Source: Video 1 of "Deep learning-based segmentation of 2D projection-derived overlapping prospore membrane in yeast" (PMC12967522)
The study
The authors build DeMemSeg, a Mask R-CNN pipeline, to outline individual prospore membranes (PSMs, up to four per cell, formed during sporulation) in 2D maximum intensity projections of budding yeast, where separate membranes can appear superimposed.

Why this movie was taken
It is the comparison case, in which the general-purpose model SAM 2 is applied to a time-lapse of a sporulating wild-type cell (SK1 background) expressing the PSM marker mCherry-Spo20(51–91). SAM 2 received manual point prompts in a reference frame, propagated forwards and backwards. Its predicted masks should be coloured overlays on the fluorescence; they are software output, not extra dyes. The paper gives 0–120 min for the sequence, but its frame interval is inconsistent (13 points, 5 min apart). The caption promises a clock and scale bar, but neither is visible in the two frames checked, and the views differ, so the match, marker and timing are uncertain; the meaning of each colour is not stated.

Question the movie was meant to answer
How do the SAM 2 masks correspond to the individual fluorescent membranes over time?

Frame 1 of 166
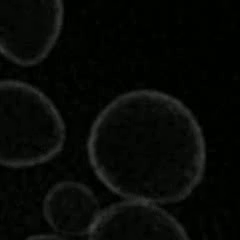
These are budding yeast cells with the marker at the cell surface and no clear prospore membranes inside. In sporulating yeast, starvation drives a diploid cell through meiosis. During meiosis II, secretory vesicles fuse at the spindle pole bodies to start up to four prospore membranes, which expand as cups, engulf the haploid nuclei and close, each providing a spore's plasma membrane. The marker is very likely mCherry-Spo20(51–91), which the authors name for a companion video showing this same field. It carries a lipid-binding segment of the SNARE Spo20 that binds acidic lipids. In vitro it responds strongly to phosphatidic acid, but not to that lipid alone [PMC4245137], so it can label the plasma membrane as well as prospore membranes. The experiment asks whether SAM 2 can keep these membranes separate as they grow and overlap in projection.

Here, each cell carries weak signal in a continuous rim around a dark interior, which fits plasma membrane labelling. A small cell abuts a larger one and could be its bud or just a neighbour. The absence of bright internal dots, cups or rings suggests a stage before prospore membrane assembly, or cells not sporulating. The hollow interiors look more like one optical section than a full projection, so membranes outside the plane could be missed. No mask is visible yet.

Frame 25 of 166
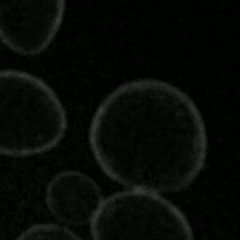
The larger cells hold steady, with the marker still confined to the plasma membrane and no prospore membranes visible. Every cell moves the same way by a similar amount, so this is drift of the field or stage rather than cell movement. Most rims keep roughly the same brightness and outline. If these cells are sporulating, they have probably not reached meiosis II, when vesicles begin fusing at the spindle pole bodies. Early prospore membranes lying outside the focal plane could still be missed.

The small cell is the exception: a soft internal spot shows through the first part of the interval and then fades. Because it dims instead of brightening, it is unlikely to be a growing prospore membrane. It could be labelled membrane inside the cell, or part of its surface passing out of focus, since its rim also dims by about a fifth by the end. The cell stays about the same size, which gives no support to its being a growing bud and fits a separate or arrested cell, as starved yeast stop budding before meiosis. The real time elapsed is uncertain, so slow growth is not excluded. No SAM 2 mask appears yet, so segmentation cannot be judged.

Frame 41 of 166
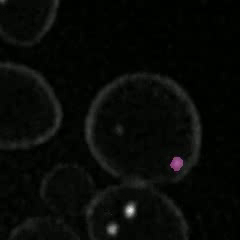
Several cells are entering prospore membrane assembly, which settles the earlier doubt about whether they are sporulating. In the lower cell, two faint internal foci appear and then brighten sharply while staying compact. The central cell follows later with a weak focus on one side and a brighter, masked spot on the other, near the cell edge. The cell at the upper left briefly shows a dim focus, and a second bright point grows where it leaves the field, so it may be starting too. This fits secretory vesicles docking and fusing on the modified outer plaques of the meiosis II spindle poles, gathering acidic lipid that the Spo20 fragment binds. Four poles are expected, so the missing foci may be unresolved, out of plane or, in the lower cell, outside the view.

Neighbouring cells are not synchronous: the left-hand and small cells still show only rims. The lower cell's rim loses about a quarter of its signal as its foci brighten, while the left-hand rim hardly changes. That favours marker redistribution in the lower cell, although slight dimming of the small cell's rim means focus could contribute.

SAM 2's first mask marks one spot in the central cell but leaves its faint partner and the lower cell's brighter foci unmasked, probably because only some membranes were prompted.

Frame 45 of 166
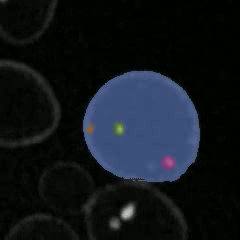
The prospore membranes are probably still small caps at the spindle poles, now gaining marker and being repositioned. In the central cell the once-faint left focus becomes several times brighter, as expected if vesicle fusion continues there. Its partner shifts inward by more than the field drift, so the two lie closer together. A faint spot beneath the overlay, next to that partner, and a slight thickening at the opposite rim are probably the other two membranes just starting, giving the four expected for four poles. In the lower cell the two foci also approach each other; one lengthens into a short bar while the other dims. The bar may be a growing cap seen edge-on or two overlapping foci, and spindle or nuclear rotation or a focus change could explain the rest.

Two SAM 2 masks fit compact foci, and a small third lies on the faint thickening at the rim. The fourth fills the whole cell out to the plasma membrane, so it does not outline a prospore membrane. Propagation from a later prompted frame may fail while signal is weak. The left focus, unmasked earlier, may therefore have been prompted but missed.

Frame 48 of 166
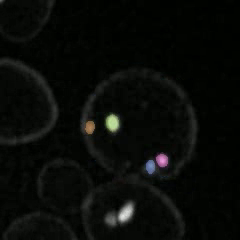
The central cell is now building four prospore membranes, one per expected meiosis II pole. They lie in two close pairs on opposite sides of the cell, as expected for two short spindles with a membrane cap at each end. All four gain signal and the left focus gains most, so vesicle fusion probably continues at every site. Each pair has a bright and a weaker member, so sister poles may start or load membrane at different rates, though focal depth could do the same. The partners also lie closer together than before. Meanwhile the central cell's plasma membrane loses about a third of its signal while the left-hand cell's rim is unchanged, the first sign that marker is moving from the plasma membrane onto the new membranes. In the lower cell the bar persists and lengthens slightly, favouring a growing cap seen edge-on, while its neighbour stays dim.

SAM 2's whole-cell mask has collapsed onto the faint spot seen earlier beneath the overlay. The mask at the rim has become a compact oval on the weak membrane there, so each of the four masks now matches one membrane.

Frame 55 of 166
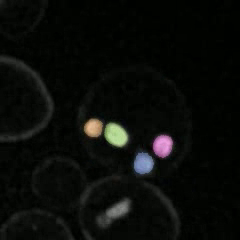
All four prospore membranes in the central cell are now expanding, and the two laggards have nearly caught up. The site beside the plasma membrane and the weaker member of the opposite pair grow from small ovals into discs about as large as their neighbours, with brighter signal showing through the masks. This suggests that sister poles differ in timing rather than in capacity, probably as vesicles keep fusing into each cap.

The central cell's plasma membrane fades almost to background while the left-hand cell's rim keeps its brightness. General bleaching or a field-wide focus change would dim both, so the Spo20 fragment is probably shifting onto acidic lipid in the growing membranes. Loss of that lipid from the plasma membrane could contribute. The right-hand pair first touches, then turns and separates, perhaps as the meiosis II spindle rotates and elongates.

In the lower cell the bar dims, then lengthens and swings, consistent with marker spreading over a growing, reoriented membrane or leaving focus. A single dim focus also shows inside the lower-left cell. SAM 2 keeps the touching pair distinct, but its filled masks hide whether these are cups.

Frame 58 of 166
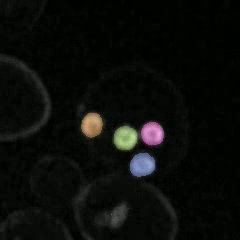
The central cell's prospore membranes are probably opening from compact caps into cups or short tubes as vesicle fusion adds membrane. Three now show a dimmer centre within a brighter margin through their masks, as expected for a hollow membrane viewed end-on, while the fourth stays more uniform. All but the elongated one broaden clearly; that one rounds up, probably by tilting toward the viewer.

Beyond field drift, the partners in both presumed sister pairs move apart, bringing one member of each pair side by side. Meiosis II spindle elongation, carrying poles with attached membranes, could explain this, but rotation is also possible. The jump is abrupt, so tracing each membrane relies partly on SAM 2 not swapping identities.

In the lower cell, the bar shortens, turns and dims while its partner nearly disappears, favouring tilt or focus loss over growth. Slight rim dimming in neighbouring cells also suggests focus or bleaching contributes. SAM 2 separates the four membranes, but its filled masks miss their hollow architecture.

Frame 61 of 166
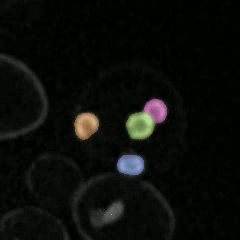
The central cell's prospore membranes are growing as hollow cups around what are probably the four nuclear lobes, while meiosis II carries their poles apart. The largest membrane widens by about a fifth and its dim centre deepens. The left membrane, uniform before, also broadens and hollows, so all four now look open inside. Its flattened side faces the cell interior and could be the cup mouth, or just a clipped mask. The lowest membrane lengthens as it narrows, suggesting a tilt toward side view.

The partners in both presumed sister pairs separate well beyond field drift, favouring spindle elongation over simple rotation, if SAM 2 kept their identities. One membrane from each pair now overlaps in projection. SAM 2 keeps them apart, but the overlay shows only one label in the shared area.

In the lower cell, the bar lengthens and brightens and its partner reappears, supporting my view that their earlier dimming came from tilt or focus rather than membrane loss.

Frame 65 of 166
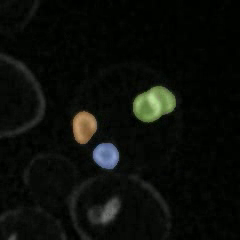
The central cell's prospore membranes keep growing while their poles probably move further apart. The left membrane lengthens by roughly a tenth to a seventh, the lowest rounds up and hollows, probably by turning end-on, and the upper-right one looks larger than before. Beyond field drift, the lowest membrane approaches the left one, while the other two move away as a couple. If identities hold, each end now has one member of each sister pair, as two roughly parallel, elongating meiosis II spindles would produce. Rotation could contribute.

In the lower cell, the bar's partner brightens and opens into a small ring, supporting two cups seen from different angles. A bright spot at the edge of the lower-left cell may mark another cell starting assembly, or a membrane entering focus.

The main change is in SAM 2: one label now covers both overlapping membranes and the fourth is no longer visible. Two lobes and the bright seam between them show that the membranes overlap in projection; nothing here indicates that they fused.

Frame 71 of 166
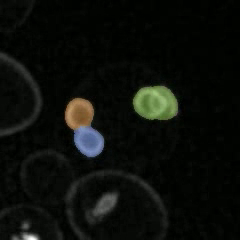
The central cell's prospore membranes keep enlarging as hollow cups while their arrangement turns. Both left-hand membranes broaden by about 10–20%, and their dim centres sit within clearer margins, as expected if vesicle fusion still supplies membrane, though tilting end-on contributes. Beyond field drift, the lower one swings toward the plasma membrane and meets its neighbour. The two groups separate only slightly while the line joining them rotates, so nuclear or spindle rotation now explains more of the movement than pole elongation. The opposite pair overlaps more deeply, with crossing outlines visible through the label, so these are still two membranes.

The lower-left cell abruptly shows several bright foci, supporting prospore membrane initiation there, later than its neighbours. Drift may also bring foci into view. In the lower cell, the ring fades and partly merges with the bar, probably by tilt or defocus.

A thin fringe of SAM 2's fourth label shows beside the overlapping pair, so that mask may lie partly beneath the other one.

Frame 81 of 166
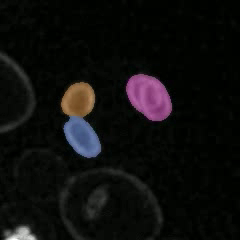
The central cell's prospore membranes are elongating, probably passing from rounded cups to deeper tubes that wrap further around their nuclear lobes. The lower left membrane lengthens by about 40% at almost unchanged width. A tilt alone could lengthen its outline, but its projected area grows as well, so growth probably dominates. Its neighbour broadens and, beyond field drift, shifts away toward the upper cell periphery, yet they still touch. The overlapping pair first packs into a nearly round outline, then stretches into an oblique oval; crossing outlines remain inside, so these are still two membranes rotating around each other. Signal per unit area falls in the left-hand pair, as expected if the marker spreads over more membrane, though bleaching or focus may contribute.

The lower cell's bar dims and broadens, with hints of a hollow centre. The lower-left cell's foci form a larger, brighter cluster as its rim fades, suggesting marker recruitment, though drift also brings more into view.

SAM 2 briefly lets the upper left membrane's label spill as an irregular ring over its touching neighbour, then clears it. It also switches the pair's single label to its fourth one, a software change that still merges both membranes.

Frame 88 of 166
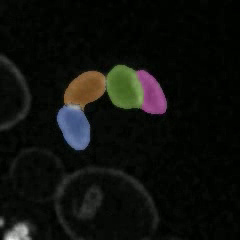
The central cell's four prospore membranes are probably deepening around their nuclear lobes and packing into an arc as they fill more of the cytoplasm. Beyond field drift, the upper left membrane lengthens and moves toward the opposite pair, whose inner member slides out from under its partner until it touches it. The gap between the two groups closes, so pole separation no longer describes the movement; crowding, rotation within the cell or tilt fits better. The pair opens into two lobes still joined by a bright overlap, confirming two membranes that had not fused.

In the lower cell, the bar now looks like an elongated, hollow tube with a ring-like end, supporting a cup seen obliquely. The small cell's rim is clearer again, so focus explains part of its earlier dimming.

SAM 2 gains a speck of the lost label, then separates the pair into two masks. It still leaves a bright membrane patch uncovered where the left-hand membranes meet.

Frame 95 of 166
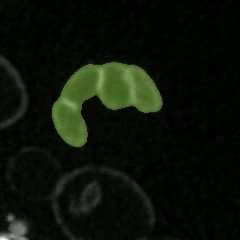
The four prospore membranes of the central cell now press against one another in a continuous arc, probably because growing cups are competing for limited space in the mother cell. The inner member of the right-hand pair shifts toward its left neighbour by more than the field drift and closes the last gap, while the other three mostly follow the drift, so packing outweighs growth here. A bright seam marks each of the three contacts, as expected where two labelled membranes lie together or overlap in projection. The four dim interiors stay divided, so nothing suggests fusion.

In the lower cell, the hollow tube resolves into a clearer loop with a faint curved extension. The extension may be the second cup, so my single-tube reading was probably too simple. The lower-left cell's cluster dims and one focus stands apart, through separation or focus change.

SAM 2 first merges the left-hand pair, then covers nearly all four with one label, despite the visible seams.

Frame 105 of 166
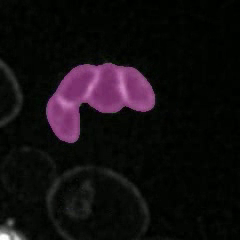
The four prospore membranes of the central cell are packing more tightly, probably because widening cups deform against one another in a confined mother cell. Beyond field drift, the second membrane from the left fills the inner notch and lengthens its contact with its right-hand neighbour, which becomes wedge-shaped: narrower toward the cell edge, wider toward the interior. The lowest membrane shortens by about a tenth. In other work, prospore membranes round up around closure, but tilt or a clipped mask could explain this shortening, and no mouth is seen closing. The bright seams persist, so the four compartments still look separate.

In the lower cell, the loop and its extension become a fainter, broader outline with a narrow tip, fitting two overlapping cups turning or leaving focus.

SAM 2's whole-cluster mask changes label repeatedly, with slivers of other labels at the notch, so several labels may be stacked over all four membranes. One label also briefly speckles the lower cell, a tracking error rather than new membrane.

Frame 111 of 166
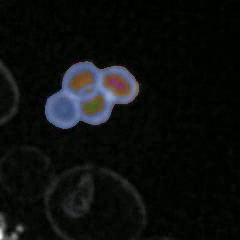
The central cell's four prospore membranes abruptly round up, which probably marks closure. Their elongated, wedge-like profiles give way to nearly circular compartments with smaller projected outlines, first in the lowest membrane and then in all four together. In other work, removal of the leading-edge coat at the cup mouth accompanies closure, and the membranes then become spherical. No mouth is seen closing, so tilt could contribute, but simultaneous rounding makes tilt alone less likely; the earlier shortening now fits the onset of this change.

The arc also collapses into a compact cluster: the wedge-shaped membrane probably slips inward while the right-hand one closes the gap. It now overlaps its upper neighbour in a lens bounded by both outlines, favouring a projection over my early optical-section reading.

The lower cell's outline sharpens into a teardrop, so its earlier fading was partly focus.

SAM 2's label islands in the dim lumens support stacked, holed masks following the whole cluster, not one label per membrane.

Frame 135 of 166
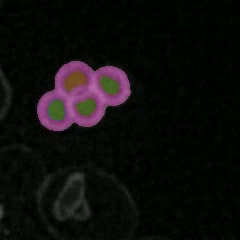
The central cell's four membranes hold their rounded form, which strengthens the case that they have closed into prespores; tilt alone would hardly keep all four near-circular. The upper-right one loses its remaining oval shape early on, and then the cluster mostly just drifts with the field. The lens between the two middle membranes persists, so they still overlap in projection without fusing. In other work, spore wall is laid down after closure, but this marker cannot show it.

The lower cell lags behind. Its teardrop brightens and lengthens slightly, and a smaller loop emerges at its base, confirming at least two membranes, still elongated and probably unclosed. Its plasma membrane fades as they brighten, fitting marker redistribution, although neighbouring rims also dim, so bleaching or focus may contribute.

SAM 2 swaps labels, then settles on one covering all four rims, with a second filling three lumens and a third the other. Its visible labels thus separate rim from interior rather than one membrane from another.

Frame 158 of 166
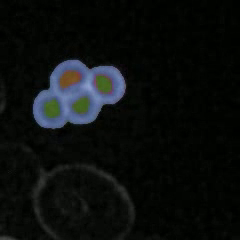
The central cell's four prospore membranes stay rounded and keep their arrangement, moving only with the field drift, as expected of closed prespores. Any spore wall assembly would be invisible here.

The lower cell diverges: its internal membranes are probably being lost, or have turned out of view. The teardrop breaks into tangled loops, shrinks abruptly to a small ring, then fades to a faint arc, while the plasma membrane grows clearer. This could be abortive prospore membranes disassembling, with the Spo20 fragment returning to plasma membrane lipids. Rounding at closure fits poorly, since the central cell's rounded membranes stayed bright. Focus change or tilt of this one cell could give the same picture, especially if this is not a full projection. The rim's recovery argues against bleaching as the main cause of its earlier dimming.

SAM 2's rim label switches once, then persists, still spanning all four membranes although their biology is unchanged.

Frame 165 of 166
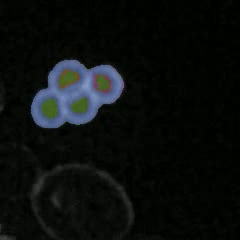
The central cell's four prospore membranes stay rounded, separate and in the same arrangement, shifting only with the field drift. This stability still fits closed prespores, although closure itself was never seen and any wall growth would be invisible with this marker.

In the lower cell, some internal membrane remains or has come back into view. The faint arc disappears, then a small patch appears nearer the opposite plasma membrane and brightens, displaced far more than the drift. It could be a collapsed remnant of an abortive prospore membrane, or another membrane tilting or moving into focus. So the loss I proposed is at best incomplete. The plasma membrane stays visible, with no further recovery to support marker returning there.

SAM 2's lumen label spreads into the one interior that had differed, leaving fringes of other labels. One label now spans all four rims and another most of all four lumens, so the masks end without a one-to-one match to individual membranes.

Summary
In sporulating yeast, vesicles fuse at the meiosis II spindle poles to build prospore membranes, which normally engulf the four haploid nuclei and become spore plasma membranes. The marker, very likely mCherry-Spo20(51–91), binds acidic lipids. Real timing is uncertain, so I use frame numbers; the file holds 50 distinct images, each shown for three or four frames, so changes arrive in steps.

Through frame 25 clear rims are the only lasting signal. The lower cell shows internal foci from about frame 31 and the central cell by frame 41; by frame 48 the central cell has four sites in two pairs. These sites grow and hollow by frame 58 while the cell's plasma membrane fades, which suggests marker moves onto the new membranes. The pairs separate and rearrange through frame 71, probably by spindle elongation and rotation. The membranes then lengthen, and by frames 95–105 four elongated membranes press into an arc. Between frames 105 and 111 all four round up, probably at closure, and stay round to frame 165. Nuclei, spindles and closing mouths were never visible.

The lower cell starts earlier, but its membranes become irregular and mostly disappear from view by frame 158, with a small patch at frame 165.

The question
The movie answers this partly. SAM 2's masks match individual membranes one-to-one while these are compact or only slightly overlapping (frames 48–64), and again briefly around frames 88–90, with a membrane patch left uncovered. Before that, weak signal lets one mask fill the whole cell (frame 45). With deeper overlap, one label covers two membranes (frames 65–87, with only scraps of the missing label showing). One label spans two membranes again at frame 91, nearly all four by frame 95 and the whole cluster by frame 105, although bright seams still divide the membranes. After rounding, labels mainly separate rims from lumens (frames 135–165). The masks thus follow total membrane area better than membrane identity. The companion DeMemSeg video of the same images separates four membranes from frame 55 almost throughout, with some clipped or uncertain boundaries where they overlap, so the images hold enough information to tell them apart. Opaque, possibly stacked overlays and the lack of hand-drawn reference outlines prevent measuring accuracy.

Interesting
First, the central cell's plasma membrane signal falls almost to background between frames 45 and 55 as its prospore membranes grow, while the left-hand neighbour's rim does not dim. That makes bleaching an unlikely cause. Growing membranes may outcompete the plasma membrane for the Spo20 fragment, or its acidic lipid may drop. I am fairly sure of the loss and moderately sure of redistribution. Summing signal over full z-stacks, alongside an independent plasma membrane protein, would test this.

Second, the four membranes round up almost together between frames 105 and 111, despite starting unevenly. A cell-wide cue may trigger closure; in other work, meiotic exit pathways (Cdc15–Sps1 and Ama1–APC/C) set its timing [PMC10890087]. The rounding is clear, the cause is not. Imaging a leading-edge coat protein such as Don1 or Ssp1, with photobleaching to test continuity, would time each closure.

Third, the lower cell starts earlier, shows only two clear membranes and ends with a small patch. Its plasma membrane keeps most of its signal until about frame 125, loses about a third by frames 131–141 after its internal loops brighten, and recovers as they vanish. This may be abortive sporulation with marker returning to the plasma membrane, but tilt or focus could mimic it, so confidence is low. Full z-stacks with nuclear and spindle-pole markers, followed by spore counts, would decide.

